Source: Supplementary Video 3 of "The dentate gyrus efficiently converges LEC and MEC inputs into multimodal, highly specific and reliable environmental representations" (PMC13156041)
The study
The authors use two-photon calcium imaging in head-fixed mice running on a ball through familiar and novel 4-m virtual tracks over five days. They compare axons arriving in the dentate gyrus from the lateral and medial entorhinal cortex with the granule cells, the principal cells of the dentate gyrus.

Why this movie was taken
It is an example of the raw granule cell recordings; two companion videos show the entorhinal axons. Wild-type C57BL/6J mice received AAV1 carrying GCaMP6s under the synapsin promoter in the dorsal dentate gyrus and were imaged through a window over the hippocampus. Green is GCaMP6s, which brightens when calcium rises with activity. Red is expected to be Rhodamine B, injected to label blood vessels so the same field could be found again each day. Single panel, single plane; the paper gives an acquisition rate of 15.5 frames per second, but whether the movie was averaged or sped up is not stated. No clock or scale bar; the mouse's position and the environment are not shown.

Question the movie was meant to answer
What does calcium activity look like across a field of granule cells while the mouse navigates, in which cells and when?

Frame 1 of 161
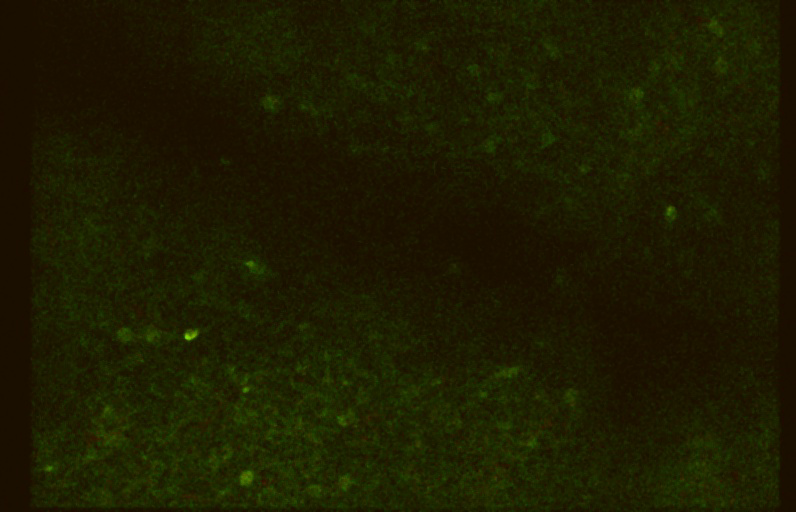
The dentate gyrus is the hippocampus's entry gate: granule cells, packed in a dense layer, receive lateral entorhinal input (largely about objects and cues) and medial entorhinal input (largely about space and self-motion) on their dendrites, and pass the result to CA3 through mossy fibres. Strong local inhibition and a high firing threshold normally keep most granule cells silent, so that similar environments recruit small, distinct groups. The experiment asks which cells join such groups as the mouse runs. GCaMP6s reports spiking indirectly, with a calcium signal that outlasts a burst by a second or more.

At this moment the population looks mostly quiet. Many somata sit near a dim baseline within a faint haze, probably out-of-focus cells and neuropil, while only a few stand out. The brightest is a small cell with a crescent-shaped signal, consistent with cytoplasmic GCaMP around a nucleus that largely excludes it. One frame cannot separate a calcium rise from high expression or an unhealthy, calcium-loaded cell; a return to baseline would settle that. Synapsin also drives expression in interneurons and mossy cells, so identity rests mainly on the layer. The dim band crossing the field is probably a vessel's shadow or tissue leaving the focal plane, rather than a silent cell group.

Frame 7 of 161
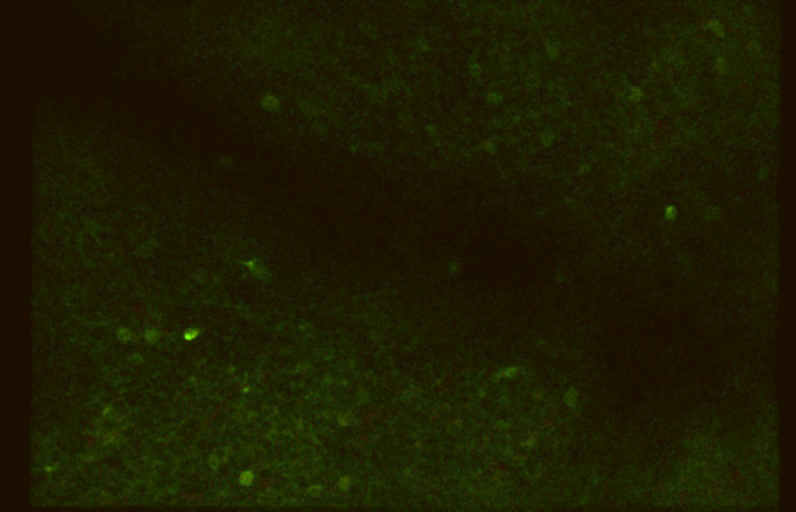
One granule cell layer cell is already firing as the clip opens. The crescent-shaped cell's GCaMP6s signal climbs by about 30% between frames 3 and 7 while its two dim neighbours stay level, which fits calcium entering during a burst better than tissue moving into focus. The climb takes about 0.3 s if frames follow the acquisition rate, and each displayed frame appears to blend about half a second of recording, so the real onset may be faster. A high resting signal could still lie beneath the rise. A compact, bright cell above the dim band brightens by about 15% over the same frames, so it is probably active too.

Most other somata only become easier to see because the opening frame is noisier. A soma inside the band becomes more distinct, so the band is not empty of labelled cells.

The cell at the band's edge keeps a short, tapering process, probably the base of a dendrite. Its shape alone cannot tell a granule cell from an interneuron.

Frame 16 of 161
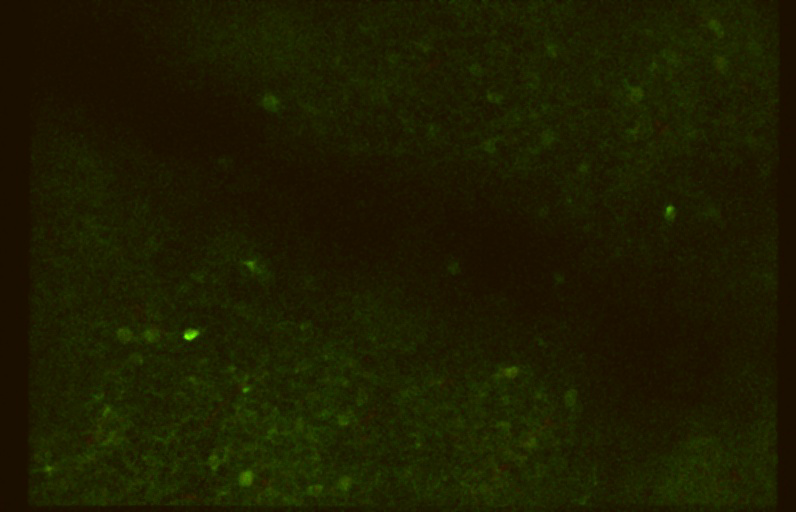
The crescent-shaped cell completes the rise of a calcium transient. Its GCaMP6s signal peaks near frames 11-12, about 60% above its opening level, and then begins to fall by frame 16. A rise with a peak and a turn argues against simple high resting fluorescence, and the cell probably fired a burst in the first 0.7 s at the acquisition rate. The compact cell above the dim band follows a similar course, peaking near frame 14 about 30% above its start. The two are far apart, so their shared timing could reflect common entorhinal drive or coincidence.

The crescent-shaped cell's two dim neighbours stay steady, so the drive or excitability that brings it past threshold is not shared by the cells beside it. They look evenly filled rather than clearly ring-shaped, which could mean GCaMP in the nucleus, out-of-focus signal or autofluorescence.

Near the lower edge, a faint ring-like soma gains a little signal, too slowly to call a burst. The cell at the band's edge keeps its bright process without changing.

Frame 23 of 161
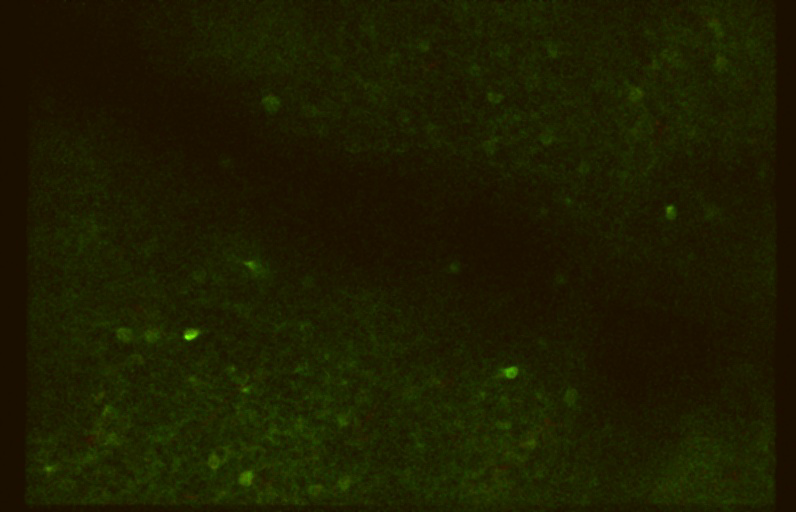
A third cell now fires, with the steepest rise so far. A soma just below the dim band, on the opposite side of the field from the crescent-shaped cell, brightens from about frame 18 and has more than doubled by frame 23, about 0.3 s at the acquisition rate. I call it the first cell to fire, as the first whose rise begins from a low level within the clip. The climb fits GCaMP6s following a burst of spikes, with calcium entering mainly through voltage-gated channels. Frame averaging probably stretches it, so the burst may have been shorter. The darker centre of the soma is expected of cytoplasmic indicator.

A focal shift is unlikely, because nearby cells and the surrounding texture stay steady. The neighbours' silence fits sparse recruitment: entorhinal drive probably brought this cell past threshold while inhibition held back the others. Whether it marks a place on the track cannot be told here.

The crescent-shaped cell and the compact cell above the band both decline by about 12%, as expected when calcium is cleared and GCaMP6s releases it after a burst.

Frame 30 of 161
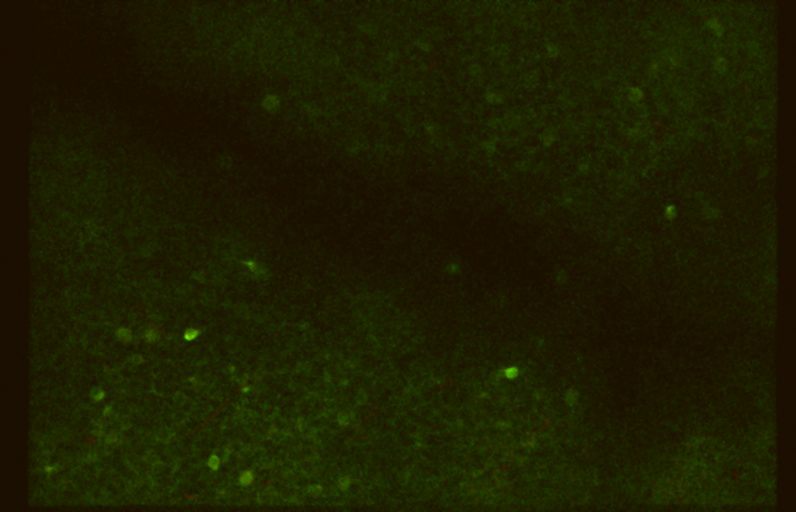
Two more cells join the active minority. Below the crescent-shaped cell's neighbours, a barely visible soma becomes a clear ring with one brighter side from about frame 25. A second ring-shaped soma, nearer the lower edge, roughly doubles from about frame 27. Calcium entry during firing explains this better than depth movement, because the larger bright cell beside the lower-edge soma does not brighten with it and the background texture holds.

The two onsets fall within about 0.2 s at the acquisition rate. That could reflect shared entorhinal drive, but two events cannot distinguish it from coincidence. Most neighbours do not join, so recruitment remains sparse.

The first cell to fire peaks near frame 28 at about three times its earlier level and then stays bright, which fits slow GCaMP6s decay or continued spiking. The crescent-shaped cell keeps falling and has lost about a quarter of its peak signal, and the compact cell above the band falls with it. Slow loss in place suggests that firing in both has slowed or stopped.

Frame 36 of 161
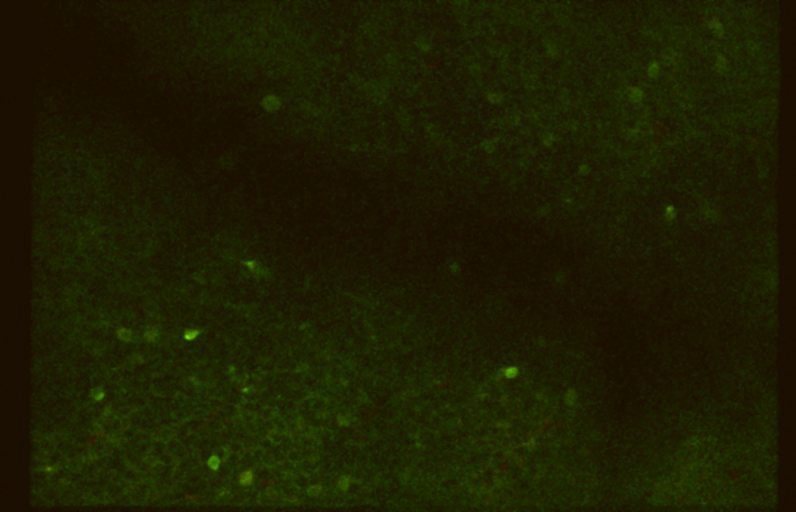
The active group gains another probable member. Far above the dim band, a small soma that was barely visible at frame 30 brightens to more than twice its earlier signal by frame 36, beside a cell that stays level. A rise over about 0.4 s at the acquisition rate fits GCaMP6s following a short burst. The steady neighbour and unchanged background texture make firing likelier than brain movement, although a slow decay in place would strengthen the case.

This soma starts to rise only a few frames after the lower-edge recruit, which is still climbing on the other side of the band. The recruit below the crescent-shaped cell's neighbours has reached a plateau.

The first cell to fire has dimmed by about 15% from its peak but stays well above its earlier level, consistent with slow calcium clearance and indicator unbinding. The crescent-shaped cell is now a third below its peak, roughly 1.6 s after it, so its brightness was at least partly a transient rather than a fixed resting level.

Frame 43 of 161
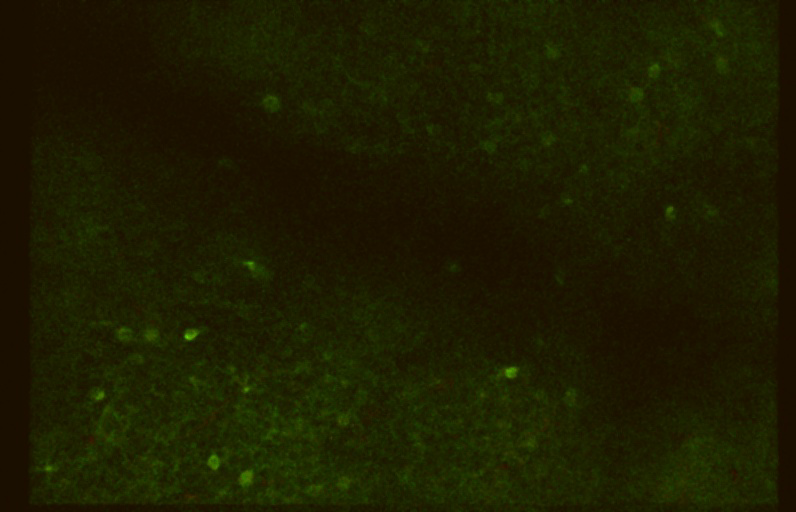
The granule cell population recruits no convincing new member here; the active minority holds its signal or starts to dim. The first cell to fire remains bright about 1.6 s after its rise began, at the acquisition rate, but is weaker than at frame 36. The lower-edge recruit has passed its peak and lost nearly a fifth of its signal, and the recruit below the crescent-shaped cell's neighbours dims more slowly. Slow loss of signal fits calcium being pumped out and buffered while GCaMP6s releases it, with little new spiking to replace it.

The small soma far above the band holds its raised signal for the whole interval, which argues against a brief focal flicker and supports firing. Its neighbour still does not follow.

The crescent-shaped cell and the compact cell above the band fall further, the former to little more than half its peak. Continued decline from an early burst explains this better than permanently high fluorescence.

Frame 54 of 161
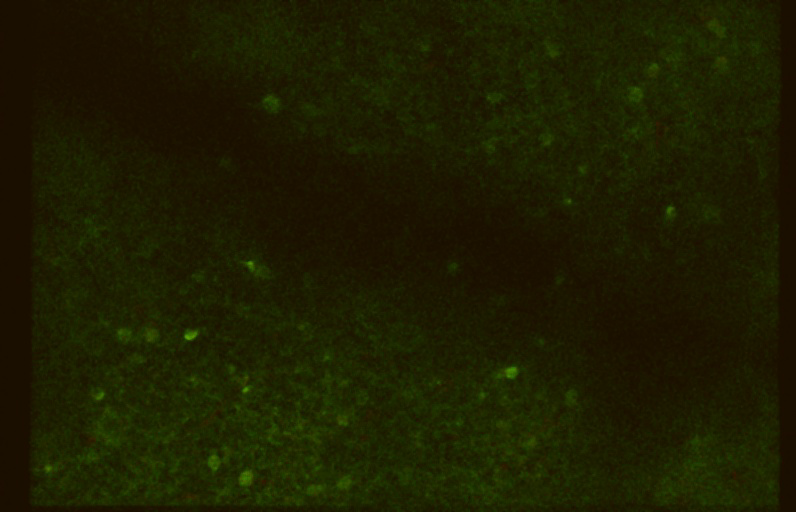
The active minority is winding down, and no granule cell clearly joins it. The two recruits lose GCaMP6s signal over about 0.7 s at the acquisition rate: one shrinks to its brighter edge, and the ring-shaped cell nearer the lower edge falls by about a third. Roughly 1.8 s after their rises began, this gradual fall fits calcium clearance and slow indicator unbinding after firing has stopped or slowed. Far above the band, the small soma also dims while its neighbour holds steady, strengthening the case that it fired.

The first cell to fire dims more slowly and stays bright more than two seconds after its rise. Further spikes could be offsetting clearance. Its adjacent stub is visible again, but the stub has not followed the soma's rise and fall, so it says little about calcium in that cell.

The crescent-shaped cell has now lost half its peak signal, with the crescent narrowing as it dims. Its half-decay takes between two and three seconds, slow but plausible for GCaMP6s after a long or repeated burst. The compact cell above the band stops falling for now, so it may have fired again weakly.

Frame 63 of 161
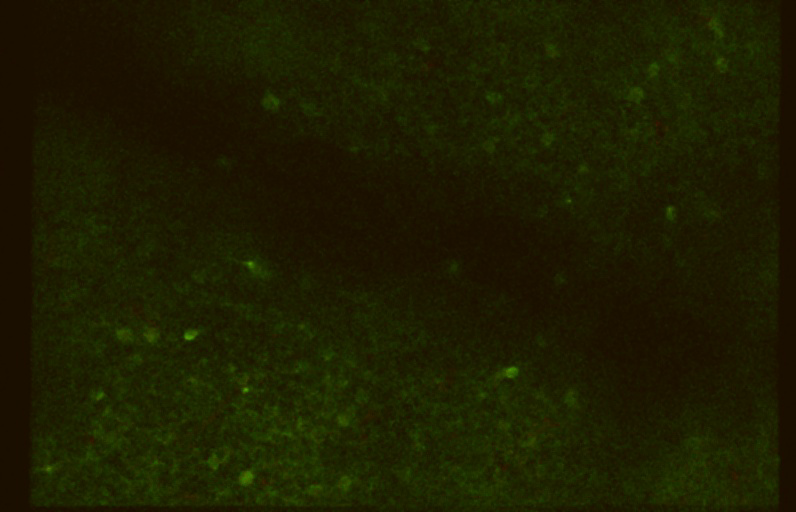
The granule cell population stays sparse and keeps returning toward baseline, with no new convincing transient. The two recruits fade further, the one below the crescent-shaped cell's neighbours to a small bright edge and the lower-edge one to a weak outline. More than two seconds after they brightened, at the acquisition rate, this fits calcium extrusion and GCaMP6s unbinding without much new firing. The first cell to fire is still bright nearly three seconds after its rise and falls only slightly, so it probably fired a larger burst or added later spikes. The small soma far above the band keeps its modest signal.

The crescent-shaped cell continues its slow decline to less than half its peak, and a short extension now seems to leave its rim. As the soma dims, thin processes that were lost in its glare can become easier to see, and a small depth change could do the same. The extension is therefore not evidence of calcium entering a dendrite. The cell at the band's edge shows a longer, thinner process while its soma stays steady, which is also not evidence of firing.

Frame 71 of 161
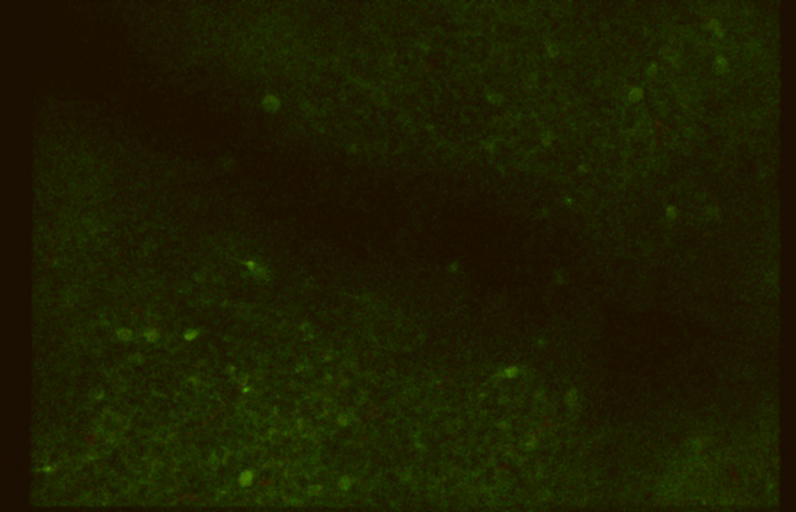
The active minority keeps returning toward baseline, and no granule cell shows a convincing new transient. The first cell to fire, which had stayed bright for nearly three seconds, is now clearly dimmer about 3.4 s after its rise began, at the acquisition rate. This is the decline expected once spiking slows and calcium is pumped out, and it argues against a permanently bright cell. The recruit below the crescent-shaped cell's neighbours is barely visible. The lower-edge recruit loses its ring gradually and has returned to about the level it had before its burst. The small soma far above the band dims with them.

The crescent-shaped cell loses a little more signal and is now at about 40% of its peak, and the compact cell above the band also dims. These smooth, separate declines in cells whose neighbours stay level are better explained by falling calcium than by depth movement. A large soma above the band becomes a cleaner ring without changing its overall brightness, so small focal changes may still alter the shape of individual cells.

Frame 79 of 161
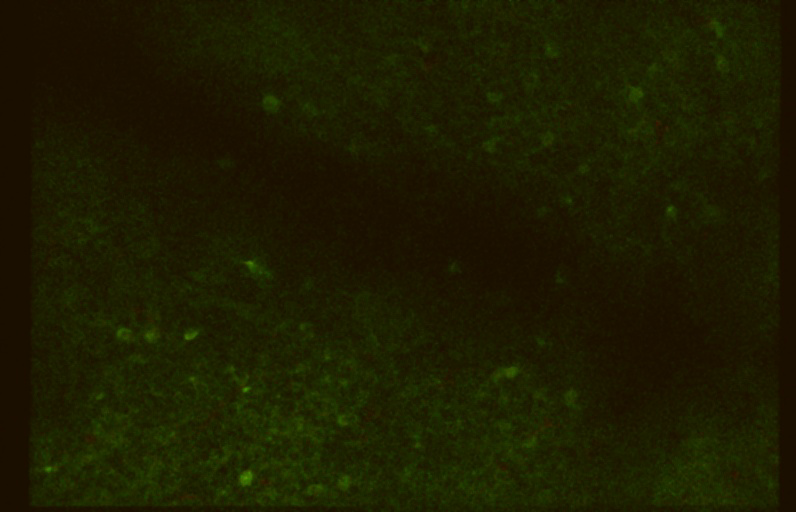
The granule cell population stays sparse and quiet, with no new convincing calcium transient in about half a second at the acquisition rate. The first cell to fire is almost back to the level it had before its burst, nearly four seconds after its rise, consistent with calcium clearance and little fresh spiking. The two recruits and the small soma far above the band also lie close to their starting levels, so one round of activity has largely run its course.

The crescent-shaped cell falls to about 30% of its peak and shows a bright rim with a darker interior. The rim-and-centre form fits cytoplasmic GCaMP6s around a nucleus that excludes it, now less masked by glare. Its farther dim neighbour looks more ring-like, which weakens my earlier suggestion that its even fill meant indicator in the nucleus. That neighbour's brightness does not change, so the crescent-shaped cell's loss is not shared by the cells beside it. Clearance after a burst is the simplest reading. The compact cell above the band holds level.

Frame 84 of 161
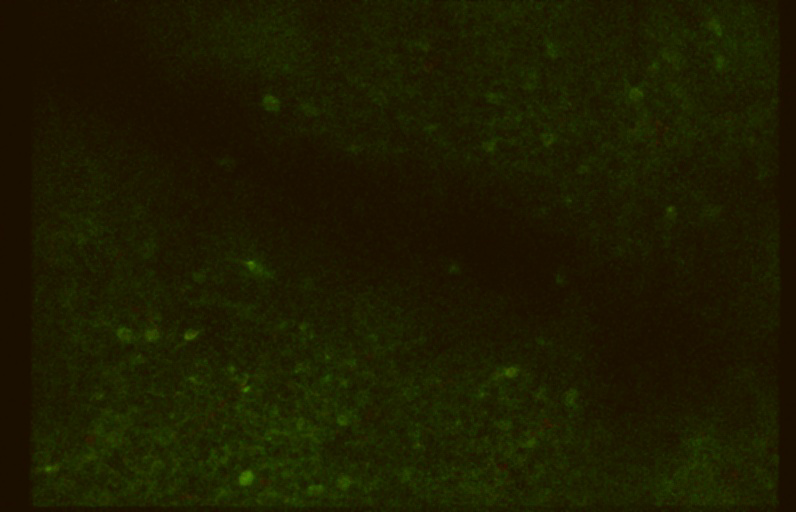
The granule cell population reaches its quietest state so far over this short interval, about 0.3 s at the acquisition rate, with no new calcium transient. The first cell to fire and the two recruits lie near or slightly below the levels from which they rose, so their GCaMP6s signals have largely decayed. The diffuse haze dims slightly as well, which could mean less activity in surrounding neurites, although a small optical change would look the same.

The crescent-shaped cell is down to little more than a quarter of its peak, and the compact cell above the band also weakens. From about frame 82 a thin process appears to leave the crescent-shaped cell's lower side, opposite the pointed end of the soma. Such a process could be a dendrite or an axon, or a neurite from another cell passing close by. If it does belong to this cell, two opposite processes would fit a granule cell with its dendrite and mossy fibre, but also an interneuron. Its two dim neighbours hold their brightness, so the long fall of this cell is not a loss of focus shared by the cells around it.

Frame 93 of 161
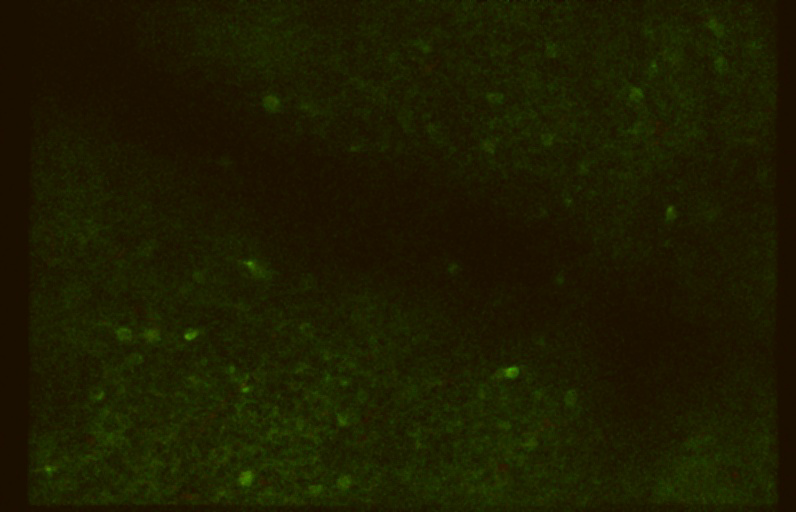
Four scattered cells brighten almost together while most of the granule cell layer stays quiet. The crescent-shaped cell turns upward at about frame 88 and gains half again by frame 93. The compact cell above the dim band and the first cell to fire both rise from about frame 89, the latter roughly doubling. The recruit below the crescent-shaped cell's neighbours starts at about frame 90 and shows as a faint ring again. All four had fired earlier in the clip, so this is repeat firing rather than new recruitment.

Their onsets fall within about 0.2 s at the acquisition rate, which is less than the half-second blending of each frame, so their true order is unknown. A common movement is a poor explanation, because the two cells beside the crescent-shaped cell and the other bright somata do not brighten. Shared entorhinal drive, or brief release from inhibition, could bring several excitable cells past threshold at once, but one event cannot rule out coincidence.

The return of signal in the crescent-shaped cell supports changing calcium in it rather than only high resting fluorescence.

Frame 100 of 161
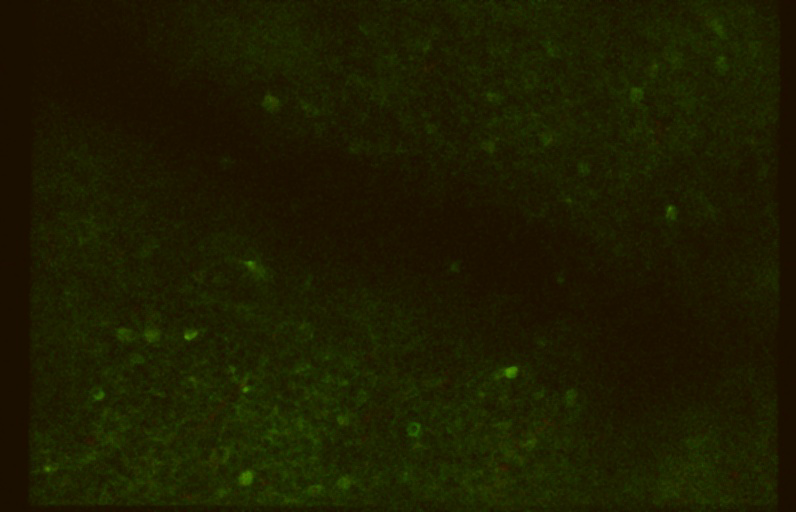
The granule cell population gains a new recruit just after several earlier members fire again. Well below the dim band, between the crescent-shaped cell and the first cell to fire, a soma that was almost indistinguishable from the surrounding neuropil shows as a faint ring by about frame 95, is obvious by frame 97 and strengthens to frame 100. A rise over roughly 0.3 s at the acquisition rate fits calcium entering during a burst, with GCaMP6s in the cytoplasm around a nucleus that excludes it. The surrounding tissue changes little, so firing is likelier than a focal shift, though a slow decay in place would strengthen this.

Below the crescent-shaped cell's neighbours, the earlier recruit keeps brightening along one side and reaches about 70% of its first peak near frame 99, so it has clearly fired again.

The first cell peaks near frame 96 and then dims slightly. The compact cell above the band is still near its renewed peak, while the crescent-shaped cell begins to fall again. Most other cells remain quiet: the active group changes membership while staying small.

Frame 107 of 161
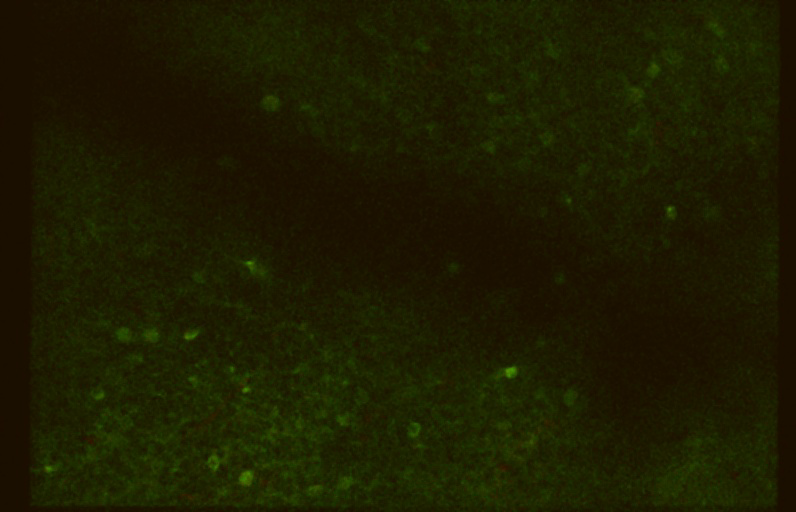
Two cells on opposite sides of the dim band fire together while the earlier group starts to fade. Near the lower edge, the recruit that fired before re-emerges from about frame 103 and becomes a clear ring by frame 107. Far above the band, the small soma that also fired before rises from about frame 104 and doubles its signal. Their onsets lie within a frame or two, under about 0.15 s at the acquisition rate, and they had also brightened within a few frames of each other in their first burst. Repeated pairing suggests a shared input, though two pairings could still be chance. Neither cell's larger neighbour brightens, so movement into focus is a poor explanation.

The recruit between the crescent-shaped cell and the first cell to fire has dimmed from its peak but keeps its ring. This decline in place strengthens the case for a real transient, as calcium is cleared and GCaMP6s releases it. The crescent-shaped cell, the first cell and the recruit below the neighbours also weaken, probably for the same reason.

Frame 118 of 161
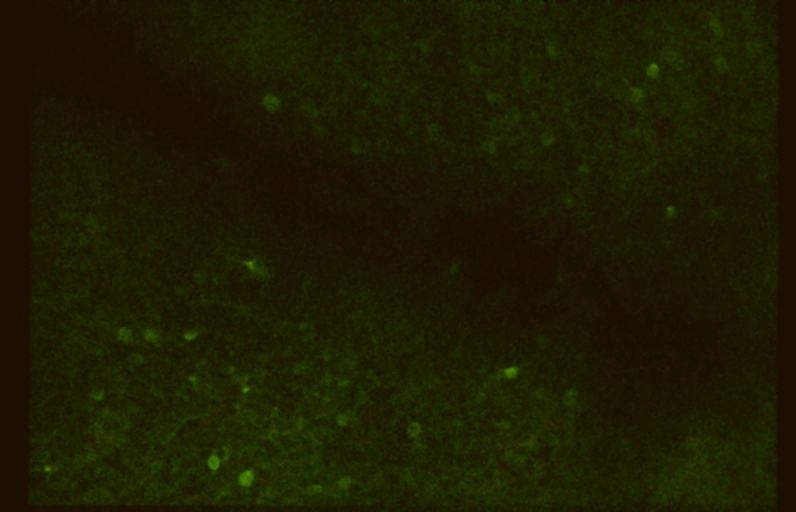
The lower-edge recruit and the small soma far above the band keep moving together. Both climb until about frame 112-113 and then stay bright to frame 118, while the larger cell beside each shows no matching rise. A rise over about half a second followed by about 0.3 s of sustained signal, at the acquisition rate, fits a burst with calcium still high. The shared course in two cells so far apart favours common drive over a local focal change.

The recruit between the crescent-shaped cell and the first cell to fire fades to a weak ring by about frame 113, roughly 0.8 s after its peak, and has stopped falling by frame 118. This slower fall after a quick rise fits calcium clearance and indicator unbinding.

The first cell and the crescent-shaped cell also weaken, so their renewed firing has probably slowed, although the surrounding haze dims slightly too. The recruit below the crescent-shaped cell's neighbours falls and then recovers a little, which is too small to call a burst. The active group stays small as its members change.

